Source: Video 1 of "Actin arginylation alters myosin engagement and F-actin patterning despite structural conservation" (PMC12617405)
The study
The authors examine N-terminal arginylation of actin, a modification in which an arginine is added to the start of the protein. They use cryo-EM, assays with purified proteins, and fission yeast. This movie contains no cells: it uses purified recombinant human β-actin and non-muscle (NM) myosin II (HMM fragment).

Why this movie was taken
It is a surface motility assay. NM myosin II is fixed to a coverslip, and actin filaments are added in buffer with ATP and methyl cellulose. Left panel: acetylated actin (Ac-β-actin). Right panel: arginylated actin (R-β-actin). Filaments are labelled with phalloidin Alexa Fluor 488 and appear dark on a grey background; the myosin is not labelled. The two panels are separate samples shown side by side. Images were taken by confocal fluorescence microscopy every 1 s for about 1 min; the printed clock runs from 0 to 59 s. Scale bar 10 µm.

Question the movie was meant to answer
How do filaments of each actin form behave over time on a myosin-coated surface, and does their behaviour differ between the two panels?

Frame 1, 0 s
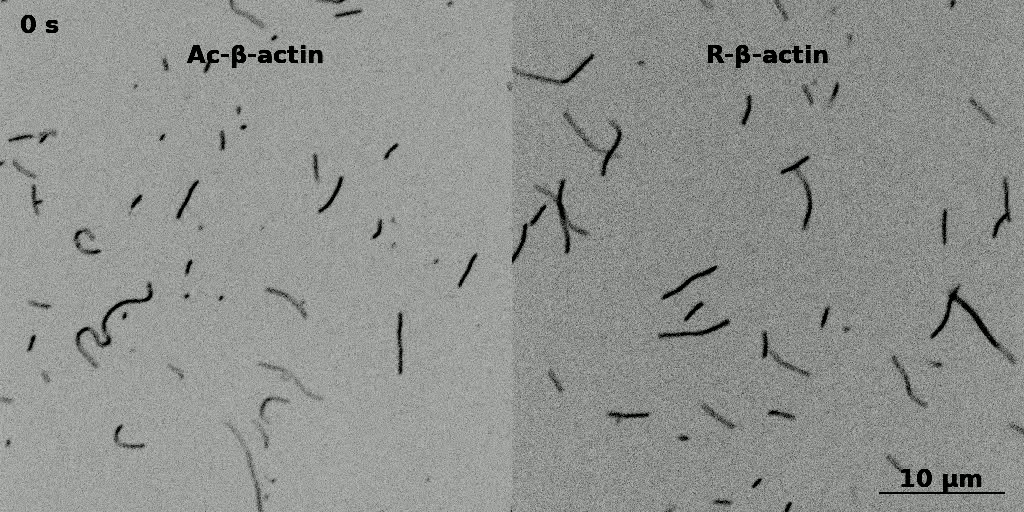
Here the actomyosin motor is stripped to its essentials: phalloidin-stabilised β-actin filaments lie over a coverslip bearing unlabelled NM myosin II HMM, the two-headed fragment that cannot assemble into thick filaments. In such assays, anchored heads bind actin, release phosphate and ADP as they stroke, then detach on binding ATP. Because the heads pull toward the barbed end, each filament should glide with its pointed end leading. Methyl cellulose limits sideways diffusion, keeping filaments near the motors between attachments. Phalloidin suppresses subunit turnover, so displacement should report motor work rather than treadmilling.

The comparison concerns actin's N-terminus, an acidic, flexible segment that contacts positively charged myosin loops in early binding. Arginine adds positive charge there and could plausibly weaken binding or alter cycling, though motility might also tolerate it.

At 0 s, both actin forms are present as filaments, mostly a few micrometres long, so arginylated actin can polymerise and bind phalloidin. Some acetylated filaments are hooked or S-shaped, while many arginylated ones are straighter. Bends could mean motors are pushing against a stuck segment, but landing or thermal bending would look similar. Fainter stretches probably lie farther from the focal plane, perhaps not fully engaged by myosin. One frame cannot show whether either population is moving.

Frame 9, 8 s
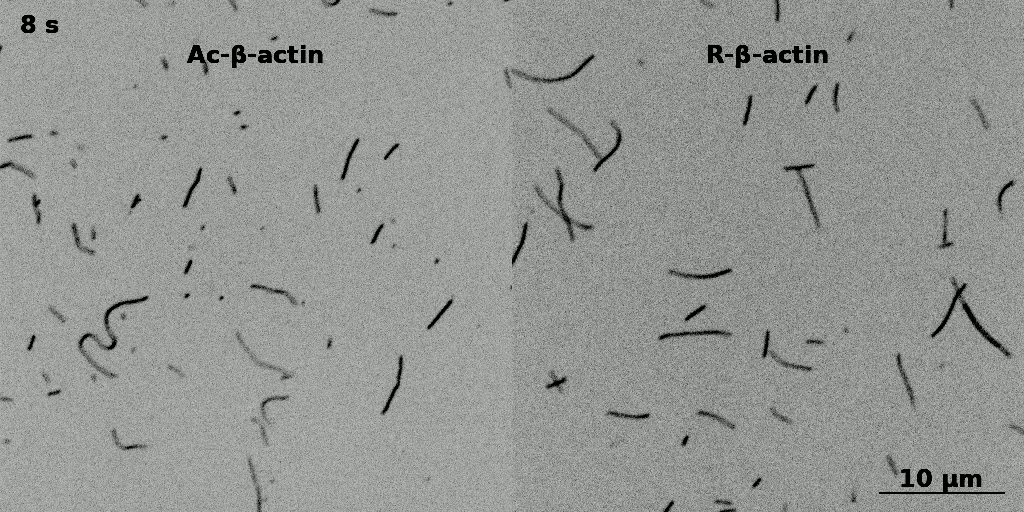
NM myosin II is now visibly doing work on acetylated actin. Three acetylated filaments in the less crowded half of their field advance roughly 3-4 µm in 8 s, about 0.4-0.5 µm/s. Each travels mostly along its own axis, with one end consistently leading. That directed, sustained motion is what many asynchronously cycling heads should produce. The filaments move in different directions because polarity sets each path. The large S-shaped filament moves too, but more slowly: its dimmer lower end leads by about 1.7 µm (0.2 µm/s), so a strongly bent filament can still be transported. Several short ones make little headway, probably through nonproductive or tethering contacts. The fastest movers are fairly straight, so bends alone are a poor sign of motor activity.

Arginylated filaments instead swing and pivot without steady progress. Most sweep their ends from side to side while one point along the filament stays put, so the motion looks thermal and the filament looks held at a local contact. One of a neighbouring pair is freer: it rotates and slides forward, then slips partly back. Sparse contacts with too few productive heads elsewhere would give this behaviour; inactive heads acting as tethers, or lower motor activity in this separate sample, could look similar.

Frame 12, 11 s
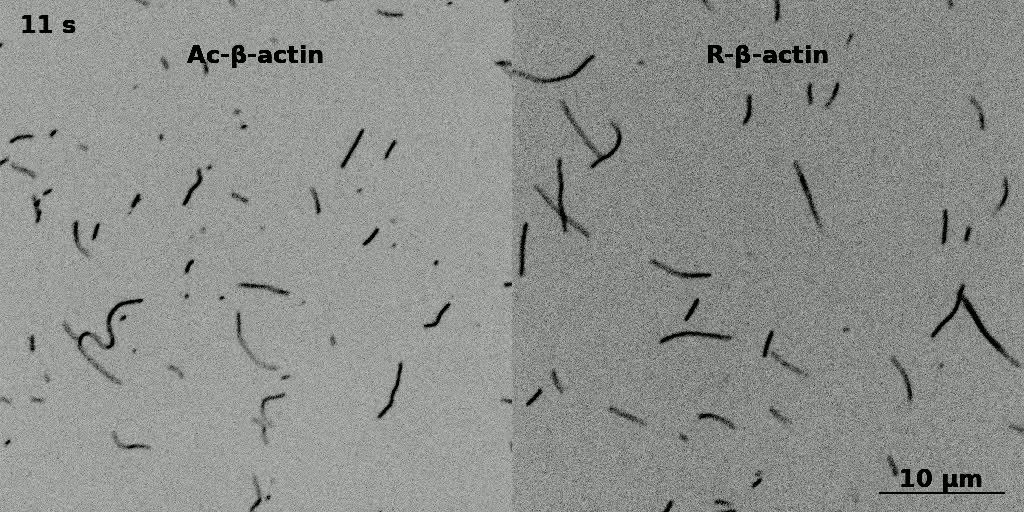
NM myosin II keeps transporting acetylated actin, but unevenly. The long upright filament among the earlier movers advances about 1 µm along its axis in 3 s (about 0.3 µm/s). Two dim filaments also creep lengthwise, one by about 1.5 µm, so being dim does not rule out motor engagement. Another mover gains little ground and buckles into an S, probably because heads behind push against a stalled or slow-moving leading segment. The large S-shaped filament goes on creeping along its own contour at about 0.2 µm/s, lower end first.

Most arginylated filaments reorient about fixed points, while a few jump. A short one swivels through roughly a right angle and comes to lie along its longer neighbour. A longer one shifts over 1 µm, mainly within one second, while its curvature reverses, and another undulates in place. The jumps fit the minority that are only loosely confined near the surface; the swivelling majority are better explained by a local tether with free ends. One short filament leaves its crossing partner lengthwise, moving about 2 µm in 2 s; that could be a motor run or axial diffusion, and only continued travel in one direction would favour the motor.

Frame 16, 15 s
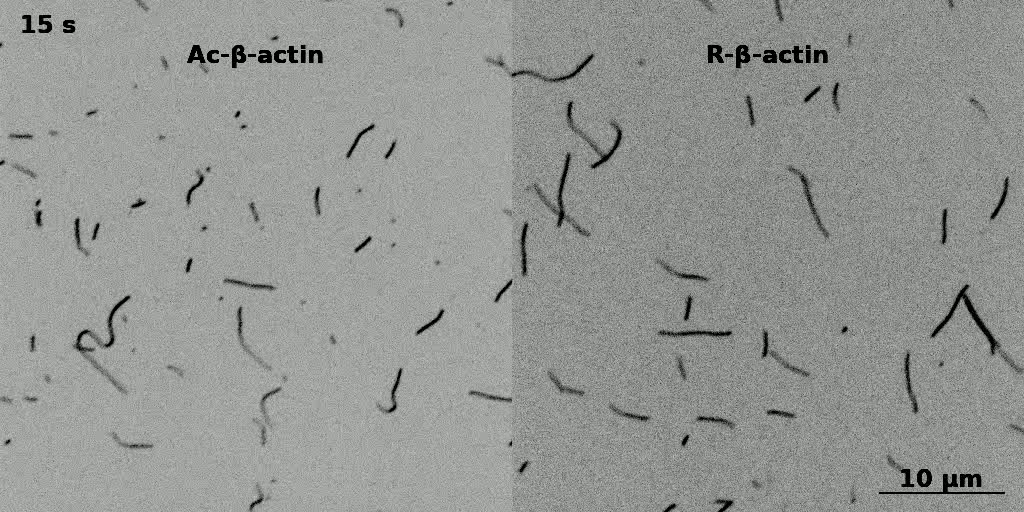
NM myosin II keeps driving acetylated actin, and the clearest run so far is a dim filament that enters at the border of the field and advances about 3-4 µm in 4 s, moving the same way every second. Other acetylated filaments move in bouts: one stays put for about 2 s, then glides lengthwise at roughly 0.5 µm/s, which suggests that tethering contacts gave way. The filament that had buckled into an S straightens and moves on, while another mover curls into a hook at its leading end, probably because the heads behind push on a held tip.

Arginylated filaments still show no comparable run. A short, mobile one goes about 1 µm one way, then appears to reverse and ends against its neighbour; one short filament vanishes and a dim one appears within a second, fitting exchange with solution or a shift in depth. These few behave as diffusing filaments. Most others pivot or flex about the same points they have occupied since the start. That persistence favours a long-lived local contact over loose diffusion for the majority, while the absence of piled-up slack near those contacts suggests that little force is being applied along the rest of the filament.

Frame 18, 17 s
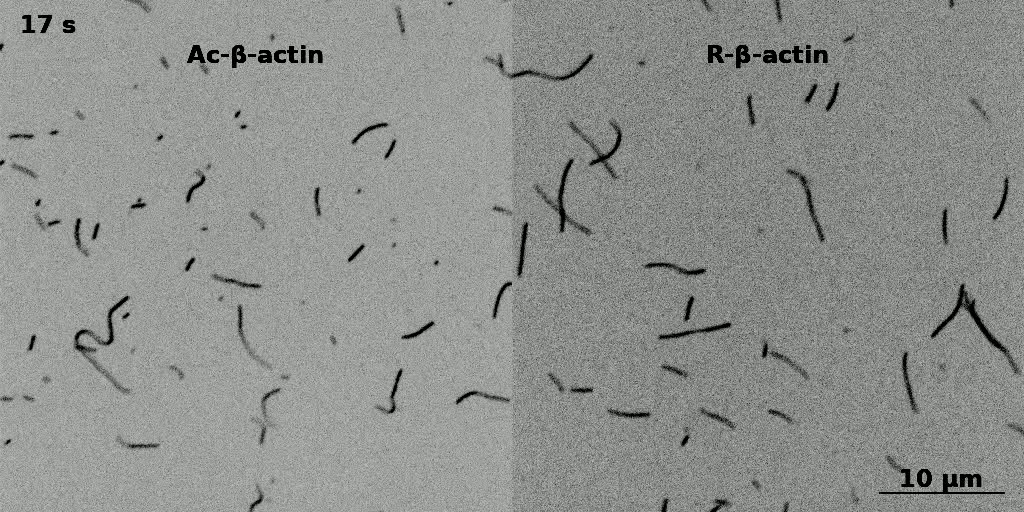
NM myosin II carries acetylated filaments along their own lengths, with the rear following the path of the front, as expected when many heads pull along one filament. The filament that had just entered at the border gains about another 1 µm in 2 s in the same direction, although its leading end now bends. At least three others also advance about 1 µm, roughly 0.5 µm/s, each in its own direction, and one rounds a curve as it goes. The large S-shaped filament and the hooked one barely move, so stalling persists.

Arginylated filaments mainly tilt or swivel about nearly fixed positions. One faint filament jumps over 1 µm lengthwise within a second, then stops; another short one is visible for only about a second. Two segments that met end to end separate, more likely neighbours drifting apart than a filament severed by force. The jumps and brief visits belong to a mobile minority that appears to diffuse near the surface. For the swivelling majority, a lasting contact at one point is the simpler explanation, though the movie does not show whether it is an inactive head, a non-cycling one or the surface itself.

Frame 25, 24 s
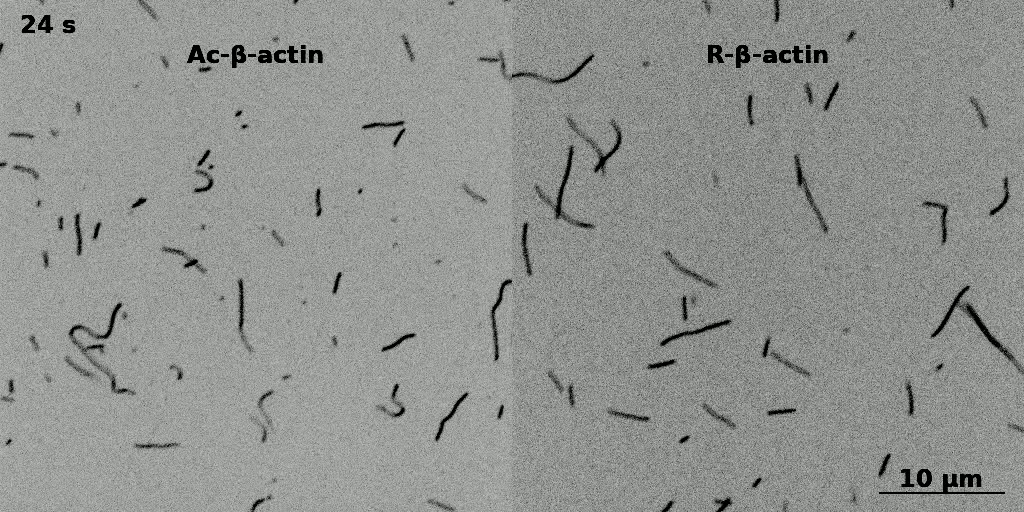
NM myosin II is sustaining long, one-way runs on acetylated actin. The filament that bent on entering at the border follows its leading end around the curve and advances about 3-4 µm in 7 s. Another feeds in nearby at a similar pace, and a dim one slides about 4 µm past a nearly stationary short neighbour. These speeds, about 0.5-0.6 µm/s, match the earlier runs, as expected if many heads share the pulling. The large S-shaped filament stops at its front by about 20 s, and a kink forms just behind that tip while the rest continues to shift, so a held front now seems to be loading it. The hooked one draws its straight part into a tighter curl, probably for the same reason.

A long arginylated filament slides about 2 µm lengthwise in 3 s, nearly as fast as these runs, then slips back about 1 µm. One motor-driven direction would not readily produce that reversal, so axial diffusion with weak holding is more likely for this one. Most others tilt or swivel about points that have stayed put since the start. One loses about half its visible length, from breakage or part of it leaving focus.

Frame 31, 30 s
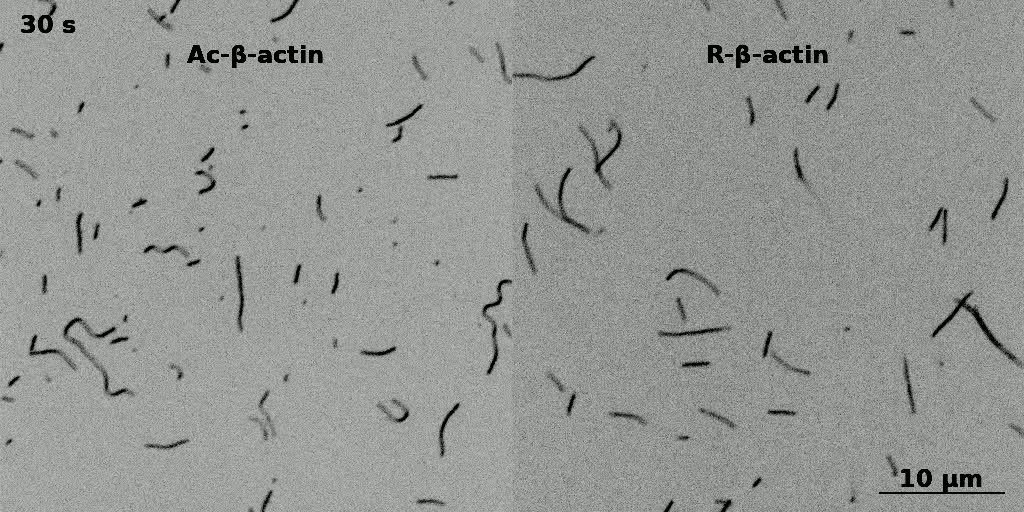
NM myosin II keeps pulling acetylated actin steadily, and now shows both productive and frustrated force. Two dim filaments glide about 2.5-3.5 µm in 6 s and come into sharper view, probably as they settle closer to the surface and more heads engage. The long upright filament, with slower but regular progress, covers nearly 2 µm (about 0.3 µm/s). At the field border, a filament keeps feeding in while its front advances only about 1 µm, so the excess length folds into a zigzag. This probably means that heads push the rear against a slow or tethered front; another filament turns wavy as its front advances.

Arginylated filaments again pivot, bow and fade in place. One short filament shifts nearly 3 µm with net progress one way, but in uneven steps while rotating and dimming, then stops. Weakly held diffusion fits best, although a brief motor pull cannot be excluded. Another swings like a hinge where it meets its neighbour, suggesting a local tether or chance contact.

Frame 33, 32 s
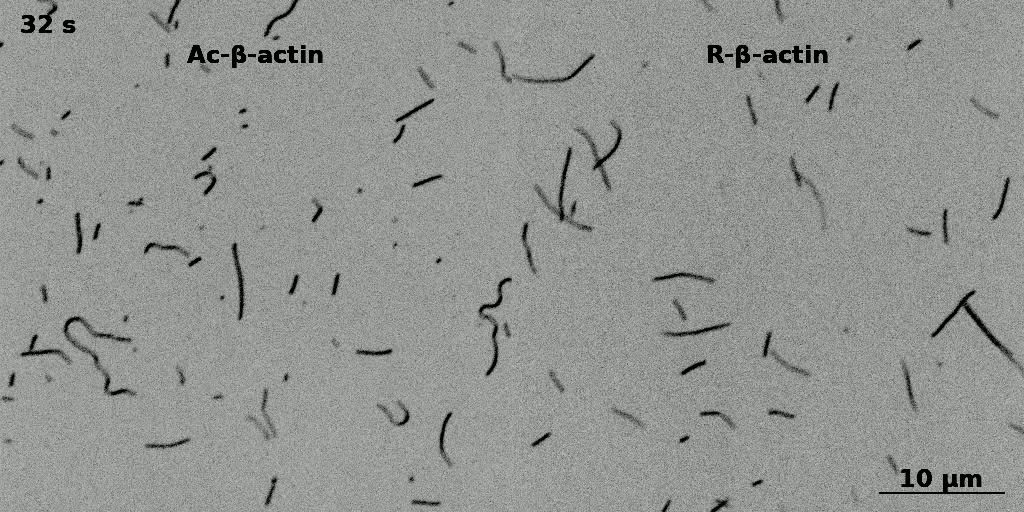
NM myosin II keeps acetylated actin moving along directed paths. One short filament bends its leading end, then its rear follows into the new direction, for about 1.2 µm of travel in 2 s. The long upright filament also gains about 1 µm, nearer 0.5 µm/s than its earlier 0.3 µm/s, perhaps because more heads are pulling or fewer are resisting. The zigzag filament at the border hardly changes, so little new length is being fed in, while another short one kinks, again suggesting a slowed front.

A short arginylated filament travels farther, nearly 4 µm in 2 s, but turns both its axis and its course, and outpaces any acetylated run so far. That points to thermal diffusion rather than stronger motor drive. A curved filament slips about 1.6 µm lengthwise, mostly in the first second, and straightens; one of a converging pair swivels to lie crosswise. Greater displacement without persistence supports weak holding of at least these filaments over rigid tethering.

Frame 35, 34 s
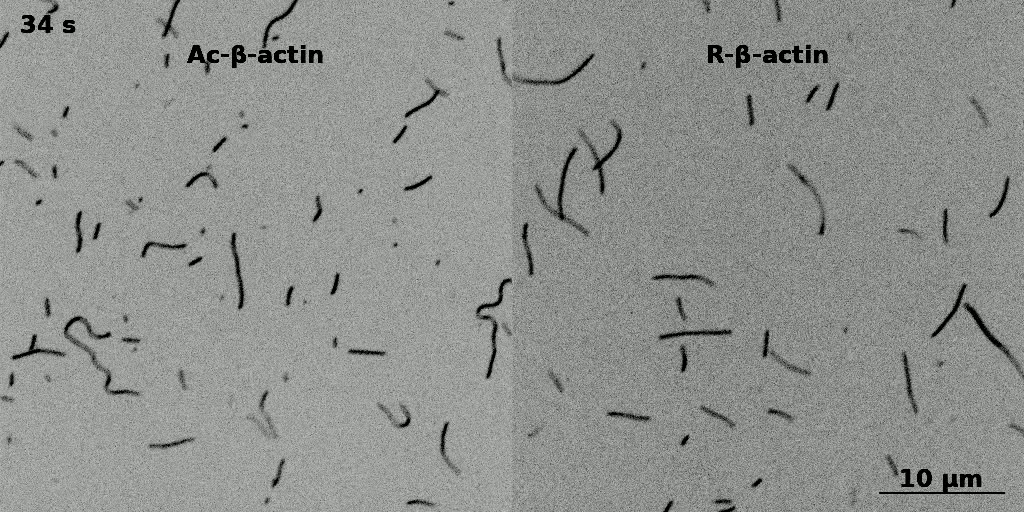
NM myosin II keeps drawing acetylated actin along its own axis. The long upright filament gains roughly 0.8 µm in 2 s, and several short ones advance 0.6-1.4 µm, each in its own direction. The short kinked filament straightens, so its front was held only briefly. At the large S-shaped filament, a gap opens between the upper arm and a short piece of about 1.3 µm beyond it. That piece is a separate traveller, not a fragment: a short filament ran up to the S, passed under its lower loop at about 11-15 s, emerged on the inner side by the mid-20s and is now gliding away past the arm's end. One filament can therefore cross another and keep its own heading. The S itself keeps its full contour length, about 14 µm.

Arginylated filaments again turn and flex without a clear run. A short one swings from oblique to upright in 2 s while its lower end stays nearly fixed, suggesting a single local attachment that allows swivelling. Another fades and returns in almost the same place, fitting movement in depth. Many of these filaments therefore seem pinned at one point rather than wholly free, though what holds them cannot be identified here.

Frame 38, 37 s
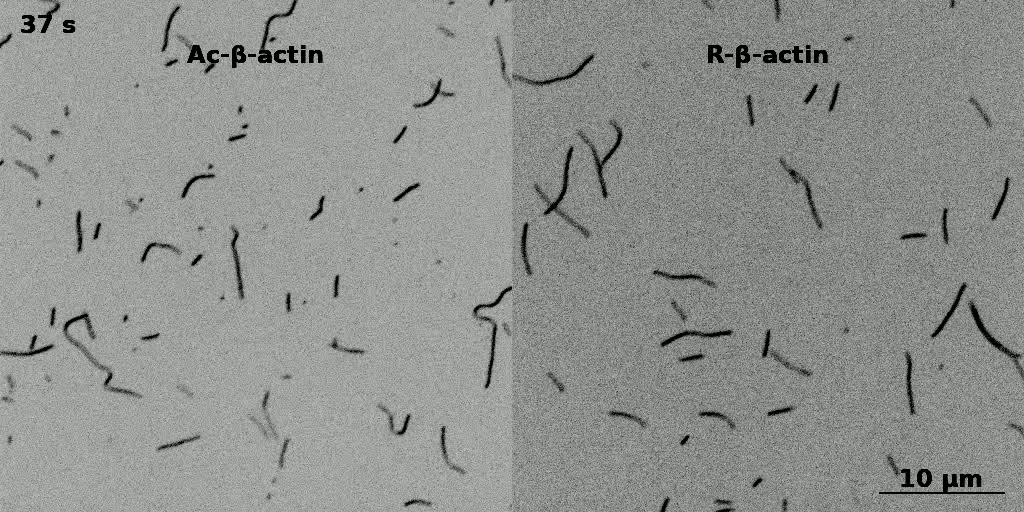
NM myosin II continues to pull acetylated actin front-first. One straight filament advances about 1.7 µm in 3 s (0.5-0.6 µm/s) until its front runs into a short, stationary filament lying across its path; the two together look like a bent tip. Two curved filaments follow their own arcs. The long upright filament gains only about 0.7 µm and its front kinks, probably as heads behind push against a brief hold. The short filament that had passed under the large S moves another 1.5 µm away on its own course. The S itself changes sharply: its upper arm, a smooth curve at 34 s, folds to a tight corner at 35 s, and at 36 s a small stub projects past that corner. The arm has probably snapped where it bends most, although an overlapping separate filament could produce the same stub.

Arginylated filaments again change orientation far more than location. A short one dims while turning through roughly a right angle, then sharpens within about 1 µm of its start, suggesting rotation with a brief lift. A longer curved one straightens and kinks, shifting less than 1 µm. Such swivelling fits loose or single-point holding, without evidence of sustained motor pulling.

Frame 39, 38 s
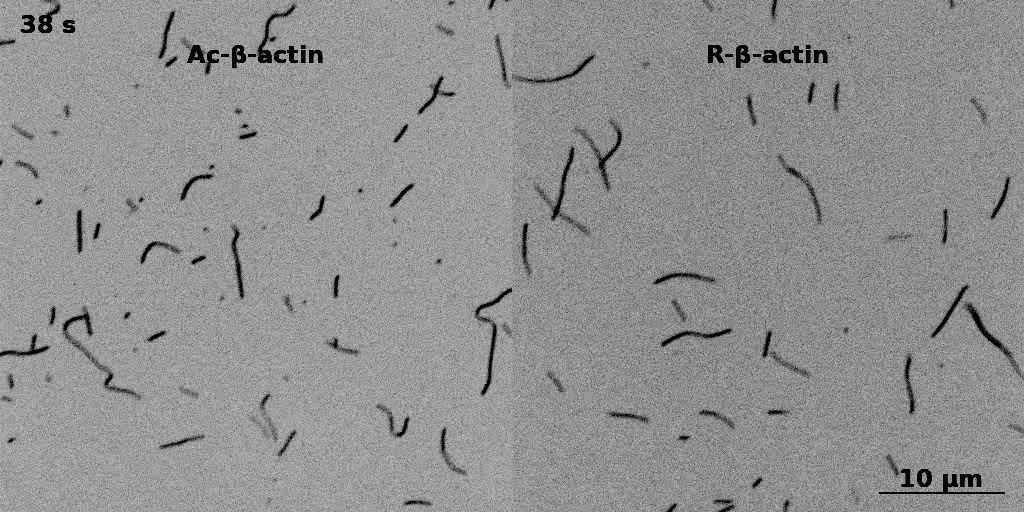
NM myosin II advances several acetylated filaments by only about 0.3-0.6 µm in this single second, in keeping with the earlier 0.5 µm/s runs. The zigzag filament at the border moves its front on by about 0.6 µm while its bend opens slightly, so the hold on that front was probably partial or temporary. At the large S-shaped filament, the inward arm now sticks out clearly on both sides of the sharp corner, so it is sliding across the bend as a piece of its own. It moves the way the arm had been feeding into the bend, as expected if it snapped there and heads kept driving it straight on. The main body stays almost stationary.

Arginylated filaments instead change shape and depth. A long one flips from a shallow S to an arch with its ends shifting little, a bending fluctuation that needs no motor pull. A short one beside its longer neighbour almost vanishes within the second and another fades in place, probably by lifting out of focus, although full release into solution would look the same. Two more swivel locally. Such rapid loss from view argues against firm attachment along those filaments, but one second cannot rule out brief, weak motor contacts.

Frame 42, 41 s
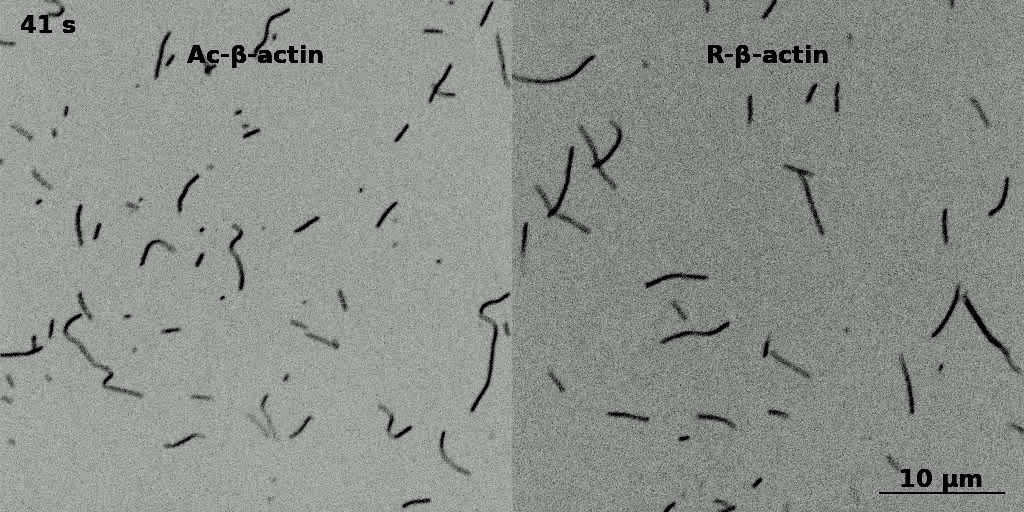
NM myosin II is pulling acetylated actin persistently while fronts differ in how freely they move. A short filament glides about 2 µm along its axis in 3 s (roughly 0.7 µm/s), and the border zigzag filament's front advances about 1.7 µm, confirming that its hold was not permanent. The long upright filament shows the opposite: its rear moves up about 0.6 µm while its front stays put, so the slack folds into a deepening S, as expected when heads push into a held tip. At the large S-shaped filament, the former inward arm slides out across the sharp corner and by 40 s lies beyond it as a separate short filament, leaving the main body ending at the corner. The arm is displaced rather than lost, and a snap at the tight bend followed by continued gliding explains this best. Myosin-driven buckling breaks actin in other reconstituted systems (PMC3545444); a crossing filament that only looked continuous remains possible.

Arginylated filaments again rock without progress. The arched one shifts about half a micrometre along its length, returns, then shifts again, and a short one tilts back and forth. Such reversals fit thermal motion with weak or local holding, not sustained motor pulling.

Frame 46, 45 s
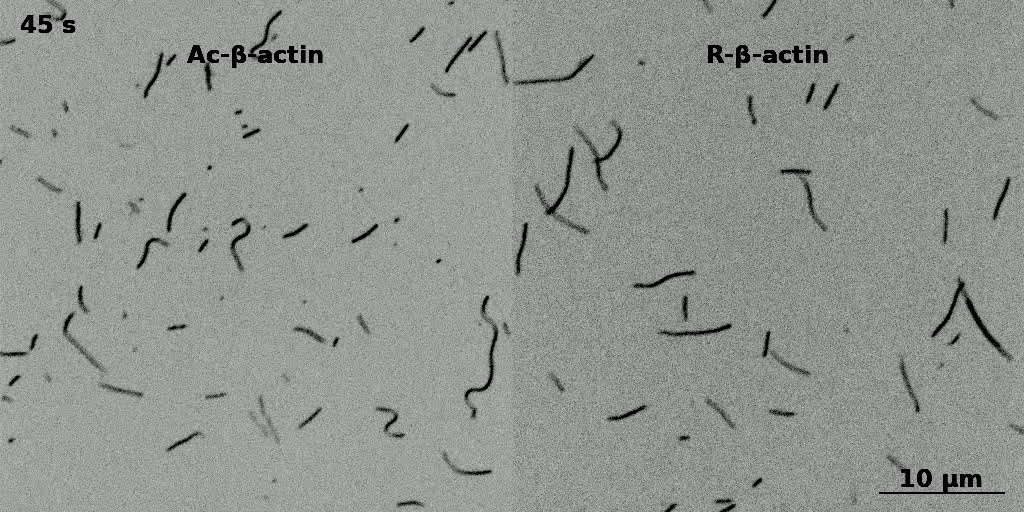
NM myosin II keeps running acetylated filaments front-first. Two short ones slide past each other in opposite directions, covering about 2.4-2.8 µm in 4 s (0.6-0.7 µm/s). This fits heads reading each filament's own polarity, since flow or drift would carry both the same way. Another is displaced by about its own length, its rear reaching the old front position. The long upright filament's rear moves up about 1.5 µm while its held front curls into a hook, and the border zigzag filament now buckles near its leading end.

The large S-shaped filament parts at its sharp lower kink between 43 and 44 s, leaving two straighter pieces and a gap. Motor-driven bending probably broke it there, though a short bridging filament leaving would look similar.

Arginylated filaments still reorient near their starting positions. The formerly arched one shifts nearly 2 µm lengthwise, then slips partly back, and others tilt or unbend, again favouring diffusion with weak or local holding.

